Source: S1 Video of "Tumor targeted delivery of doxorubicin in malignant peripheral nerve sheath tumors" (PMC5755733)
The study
The authors work on malignant peripheral nerve sheath tumors (MPNSTs). They attach the cytokine IL13, a ligand of the receptor IL13Rα2, to liposomes loaded with the drug doxorubicin (IL13LIPDXR) and test this formulation on MPNST cells in culture and on tumors in mice.

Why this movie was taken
It is the three-dimensional culture test. ST88-14 cells, a human MPNST line, were grown without anchorage on agarose for 3-4 days into a multicellular spheroid, moved to a glass-bottom dish and exposed to 20 µM IL13LIPDXR at room temperature under a confocal microscope. Red is the drug's own fluorescence. The grey image appears to be transmitted light; the paper does not say what the blue/magenta signal is. Z-stacks were taken every 15-30 min up to 120 min and compiled into this single-panel clip of 30 frames. No clock or scale bar is visible in the frames supplied, and it is unclear how depth and time are ordered, so successive frames may differ in focal plane as well as time.

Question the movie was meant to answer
Where is drug fluorescence found in and around the spheroid during exposure, and does this change over time?

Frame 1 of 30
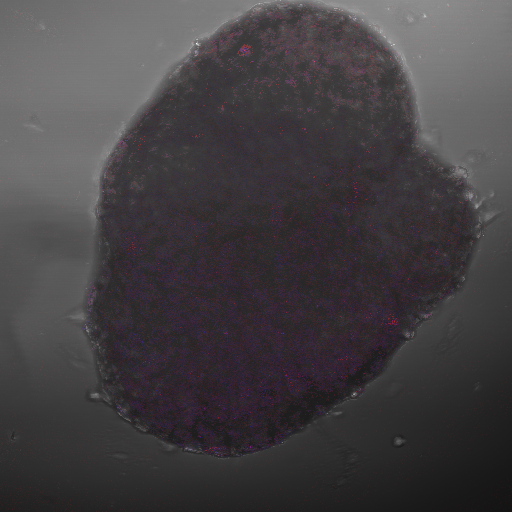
The spheroid is a small avascular stand-in for a tumor. ST88-14 cells, denied a surface to attach to, have adhered to one another in a compact mass with a large main body and a side lobe, so thick that it blocks much of the transmitted light. A few rounded or loosely attached cells fringe its otherwise smooth margin. With no blood vessels, anything reaching the inner cells must pass between or through the outer ones. Liposomes, typically around 100 nm across, generally move through such tissue far more slowly than free doxorubicin.

The formulation is designed so that IL13 binds IL13Rα2, cells internalize the liposome, and released doxorubicin reaches nuclear DNA. The experiment asks how far drug fluorescence gets; that signal alone cannot separate intact liposomes from freed drug, and tightly packed doxorubicin in liposomes is often quenched.

At this point the spheroid shows almost nothing that can be called drug. A weak haze covers much of the tissue, but it appears almost equally in the drug channel and the unidentified channel, and only where the transmitted light exceeds a set brightness, so it probably comes from merging the images rather than from doxorubicin. Scattered specks and a few small clusters near the margin stand out; they could be autofluorescent or damaged cells, or early liposome binding. The surrounding medium has almost no drug fluorescence either, so the formulation may not have been added yet. No drug-rich rim has formed in this plane.

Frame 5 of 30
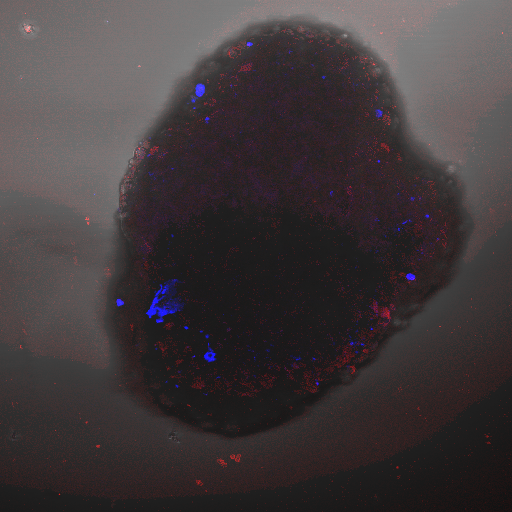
Drug fluorescence now marks the spheroid's outer cells: a broken band of granular patches follows much of the margin, strongest at the broad end and on the side lobe's flank. The surrounding medium abruptly gains drug-channel signal and shifting bright clumps after the first frame, probably the arriving formulation and some aggregates, so that frame probably predates exposure. The rim patches then build more gradually. Peripheral cells meet liposomes first, and binding or uptake there would hold drug near the surface; the granules fit endosomes, but receptor-dependent entry is not shown.

The core stays nearly drug-free. Its dark area widens because less transmitted light gets through the tissue and the haze from merging the images drops out, which says nothing about drug. The imaged level did change after frame 1, when the cells lying on the dish floor vanished from view. From frame 3, however, a small body near the left-hand flank, marked by the unidentified signal, holds its brightness, so rim growth since then need not be a depth effect. The unidentified signal now marks discrete bodies, some ring-like, and one fibrous fan; dying cells, debris or matrix are all possible.

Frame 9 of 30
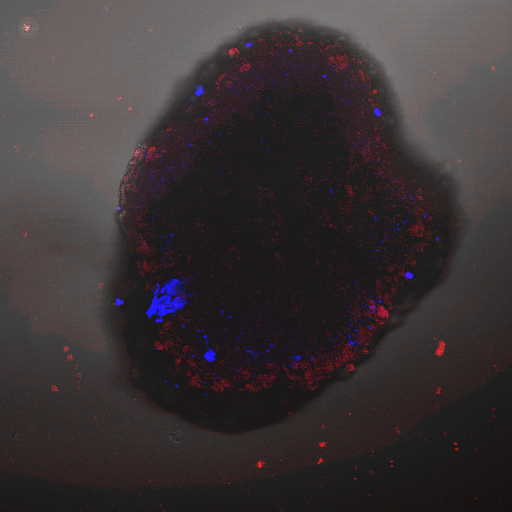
The outer cell layers hold more drug signal: the granular patches have brightened step by step and merged into a nearly continuous band around the broad end and the side lobe's flank, with new cell-sized clusters at the narrow end. The strongly drug-marked area roughly doubles over these four frames. This fits peripheral cells binding or taking up liposomes faster than drug moves inward, though the patches do not resolve membrane, endosomes and nuclei. Bright clumps in the medium shift from frame to frame, so they are probably loose, while the rim patches stay put, as cell-held drug should.

The core has only sparse grains. The dark zone spreading to the narrow end again follows falling transmitted light, not drug leaving cells. A loose body next to the broad end stays equally sharp, and a small body beside the fibrous fan keeps the same unidentified signal, so the imaged level is nearly steady and most of the rim's brightening is probably real accumulation. At the broad end the band lies inside the transmitted-light outline, as expected if the section lies away from the spheroid's widest level. The fan fills in without moving; a small change of level or slow labelling could explain it.

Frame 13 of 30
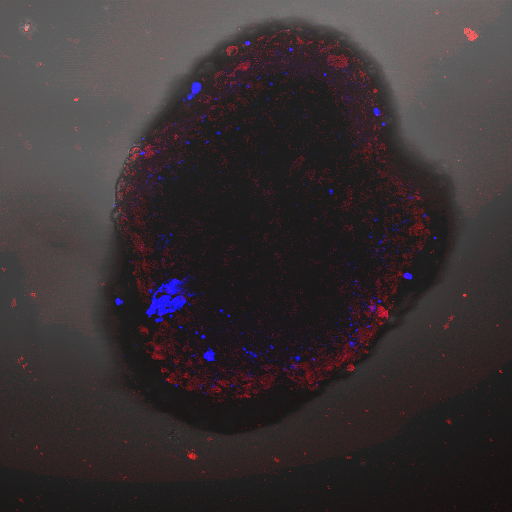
The spheroid's outer cells still carry most of the drug signal, with no clear inward front, so this interval gives little evidence of deep penetration. The rim keeps loading: its strongly marked area grows by about half, and it now continues along the flank above the fibrous fan and around the narrow end. Tissue already in the band brightens only slightly. At the broad end, the band's outer edge shifts toward the spheroid's outline as new cell-sized patches appear outside older ones. Inward-moving drug would not push this edge outward. The fan and the bodies around it hardly change, which argues against a large change of imaged level; the spheroid may be settling or tilting so that more of its surface enters the section, while uptake adds brightness.

One rounded cell at the narrow end shows a drug-bright ring around a dimmer center. That suggests drug at its surface or in its cytoplasm rather than mainly in its nucleus, but one cell in one plane cannot settle this. The unidentified signal also gains small bodies, many just inside the drug rim. The core gains only a few faint clusters, barely above the grain; strong light loss in the tissue could hide more drug there.

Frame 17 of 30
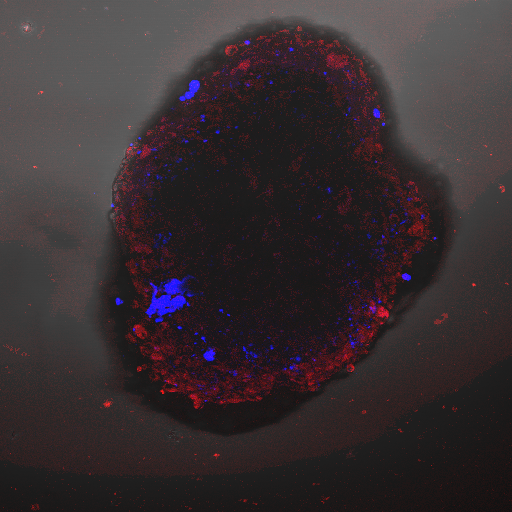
The drug-bearing rim brightens and spreads outward again, with no clear sign of drug advancing inward. Cells already in the band gain only a little, and most of the added signal comes from cell-sized patches along the broad end's edge, some protruding singly. The imaged level stays nearly the same meanwhile: the fibrous fan and the bodies beside it barely change, and small drug-bright clumps, one of them stuck near the side lobe, stay in the section. The new patches are therefore probably outer cells gaining drug or being carried into the section as the spheroid settles or tilts, rather than slices at steadily different depths.

Below the fan, a faint patch becomes a cell with a bright shell around an eccentric dark hole, which shrinks until the cell looks nearly filled. The hole could be a nucleus or vacuole; a slight shift of the cell through the section would close it just as drug entry would, so nuclear delivery is not shown.

Drug-bright clumps in the medium drift past the stationary spheroid in regular small steps, probably on a slow current. Clumps that remain in view while drifting do not fit a rapid sweep through a z-stack; they fit evenly spaced times at one level. The core keeps only its faint clusters.

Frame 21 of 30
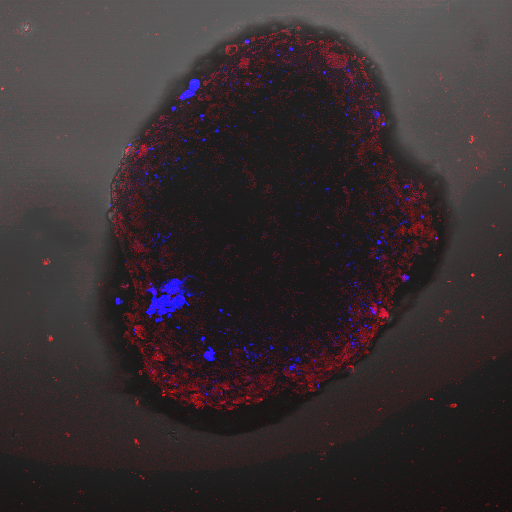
The spheroid's drug signal stays concentrated in its outer shell and keeps increasing there rather than moving deeper. At the broad end, singly protruding cells give way to a brighter, more continuous band, with elongated patches lying parallel to the margin, as flattened surface cells would. Drug-marked cells also extend farther toward the tip of the side lobe, again outward rather than toward the core.

Below the fan, the shell-like cell shows its dim center again before shrinking to a more filled patch by the end. Small bodies in the unidentified signal beside it come and go in step, so the cell and its surroundings are rocking slightly through the section. This reversal weakens any reading of the earlier closure as drug steadily entering a nucleus. It also separates two processes: the section wobbles by less than a cell, while the rim's total drug signal climbs without reversing, so the rise cannot come from that wobble.

Aggregates in the medium follow smooth paths that curve past the stationary spheroid in small, even steps, supporting slow flow and regularly spaced frames without long gaps. The core keeps only sparse, weak clusters, some in the same places as before, though light loss could hide more drug.

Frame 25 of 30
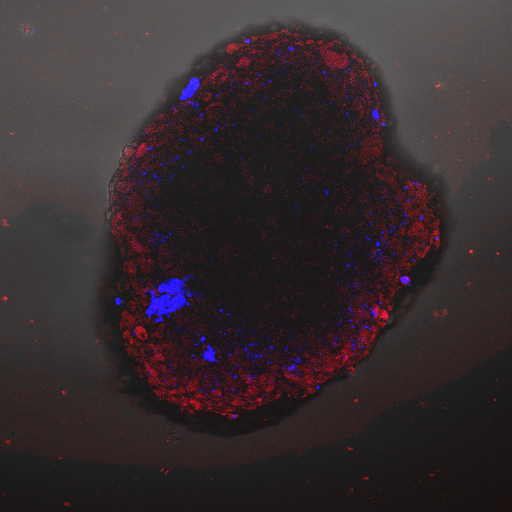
The outer cells still hold most of the drug, and two of them now change in opposite ways, which fits small local shifts through the section better than a shared wave of nuclear entry. Below the fan, the filled patch reopens over successive frames into a bright shell around a dark hole, much as it looked several frames earlier, while the ringed cell at the narrow end becomes filled. The filled look therefore remains weak evidence of nuclear delivery. Because the shell-like cell has returned to nearly the same view, the rim can be compared at a similar level: its strongly drug-marked area is now clearly larger, so drug is accumulating there over time.

The broad-end band reaches farther outward again, and drug-marked cells fill more of the side lobe's tip, widening the loaded shell rather than showing inward delivery. On the flank below that lobe, a small body strengthens in both drug and unidentified signals. A damaged cell or debris holding drug is possible; bleed-through is a weak explanation, because the brighter fibrous fan shows little drug signal. In the core, a faint arc-shaped cluster fades as a small one appears elsewhere, while an elongated one stays in place; none forms a front continuous with the rim.

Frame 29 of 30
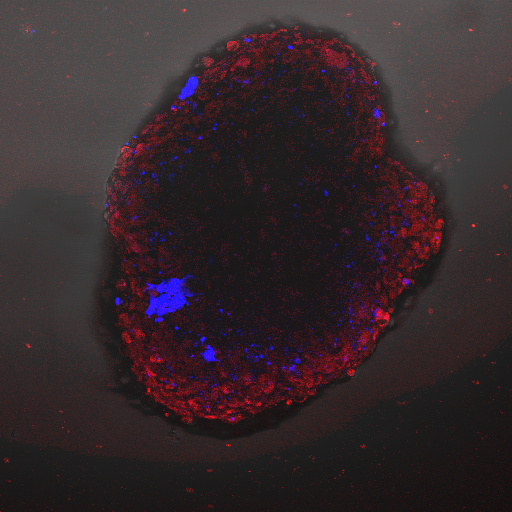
The spheroid's outer cell layers keep gaining drug signal to nearly the end of the clip. Surface cells at the broad end form a brighter band nearer the outline, and rounded cells stand out along the lobe's tip and the narrow end, where the outer band brightens most clearly. Cells along the margin are also sharper in transmitted light than earlier, so part of the outward spread probably reflects the spheroid settling or tilting until more surface cells lie in the section. The fibrous fan and the small body beside it stay unchanged, so the section is not sweeping through the tissue.

Below the fan, the shell-like cell's dark hole closes, then the cell shrinks and dims among its neighbours. A small shift out of the section explains this more simply than drug filling a nucleus and then vanishing, although cell damage is not excluded. The body on the flank below the side lobe loses about half of its unidentified signal while its drug signal keeps rising, so the two signals do not simply leave focus together.

The drug signal fits bound or internalized drug, but shows neither IL13Rα2-dependent entry nor release from liposomes. The core keeps only sparse, weak clusters. The movie thus supports growing peripheral accumulation; deeper penetration remains undecided because light loss could hide drug there.

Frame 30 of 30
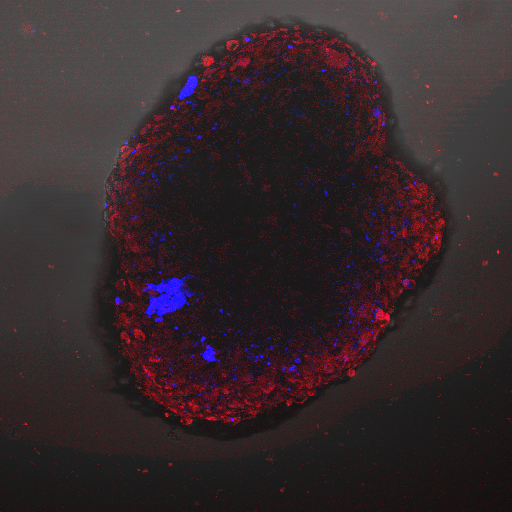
The spheroid ends the clip with drug still held mainly by its outer cells, and this last step continues the gradual gain in that shell rather than starting a new phase of delivery. At the narrow end, the rounded cell that had looked filled shows a bright ring around a dark center again, while its neighbor brightens. On the flank below the fan, the shell-like cell also strengthens again and regains a dimmer center, beside a second elongated drug-bright cell. Both ringed cells thus reopen together, as a slight return of the section to an earlier level would produce, without drug having moved out of nuclei.

Seen at a level resembling earlier ones, the rim is nonetheless brighter and wider than before, which supports accumulation over time. At the broad end, small rounded surface cells stand out more clearly along the band's edge. The core keeps the same sparse, weak clusters in much the same places, with no front reaching it from the rim. Growing peripheral association of drug is therefore well supported, but penetration, receptor dependence and nuclear delivery are not established here.

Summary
The spheroid behaves as an avascular tumor mass: its outer ST88-14 cells meet the formulation first, and drug must pass them to reach the core. Frame 1 shows a few clusters and a haze that comes from merging the images, with almost no drug signal in the medium, so it probably predates exposure. By frame 5 drug-bearing aggregates appear in the medium and a broken, granular rim marks the outer cells. The rim is nearly continuous around the broad end by frame 9, and it brightens and spreads outward through frames 17-30 to include the side lobe and narrow end. Binding or endocytosis at the periphery would explain this drug retention. Stationary bodies and stuck aggregates stay in view for many frames, so later frames look like successive times at nearly one level, not a sweep through depth. Individual cells rock slightly in and out of the section, switching between ringed and filled, while the rim's drug signal rises without reversing. Some outward spread probably comes from the spheroid settling or tilting into the section. The core keeps sparse, weak clusters throughout. The experiment covers up to 120 min, but individual frames cannot be assigned minutes.

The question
The movie largely answers it. Drug fluorescence lies mainly in the outer cell layers, with loose aggregates in the surrounding medium and little detectable signal in the core; frames 9, 17, 25 and 30 show this clearly. It increases over time: the strongly drug-marked area grows about fourfold from frame 9 to frame 30, and tissue already in the band at frame 9 becomes about half again as bright. About half of the gain after frame 13 lies outside the earlier band, so new surface cells entering the section contribute. No drug front moves inward; only a faint graded signal behind the rim strengthens. In other spheroids, liposomal doxorubicin also stayed in the outer layers while free drug spread deeper [PMC11936199]. Poor core signal does not prove poor penetration, since light is lost in thick tissue and liposomal doxorubicin can be quenched. Receptor dependence, drug release and nuclear delivery are not shown.

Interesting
First, neighboring outer cells differ strongly in drug signal (frames 17-30). They may vary in IL13Rα2, endocytosis or membrane damage. The difference is clear, but its cause is uncertain. Receptor staining, a viability dye, excess free IL13 and untargeted liposomes would separate these.

Second, some cells show a bright shell around a dark center (frames 17-20, 25, 30), suggesting drug in cytoplasm or at the surface, with the nucleus not yet loaded. Confidence is low to moderate, because small shifts of the section alter the pattern. Imaging at a locked depth with nuclear and lysosomal markers, plus labelled liposome lipid, would test this.

Third, the unidentified signal marks a persistent fibrous fan and many small bodies, mostly in the outer shell, and the number of bodies grows from frame 9 to frame 30. These could be matrix, a foreign fiber, dead cells or debris; I cannot choose, although the growth would fit progressive labelling or cell damage. Its scarcity in the core hints that light loss hides deep signals generally. Identifying the channel, imaging an untreated spheroid, and clearing or cryosectioning would test both ideas.

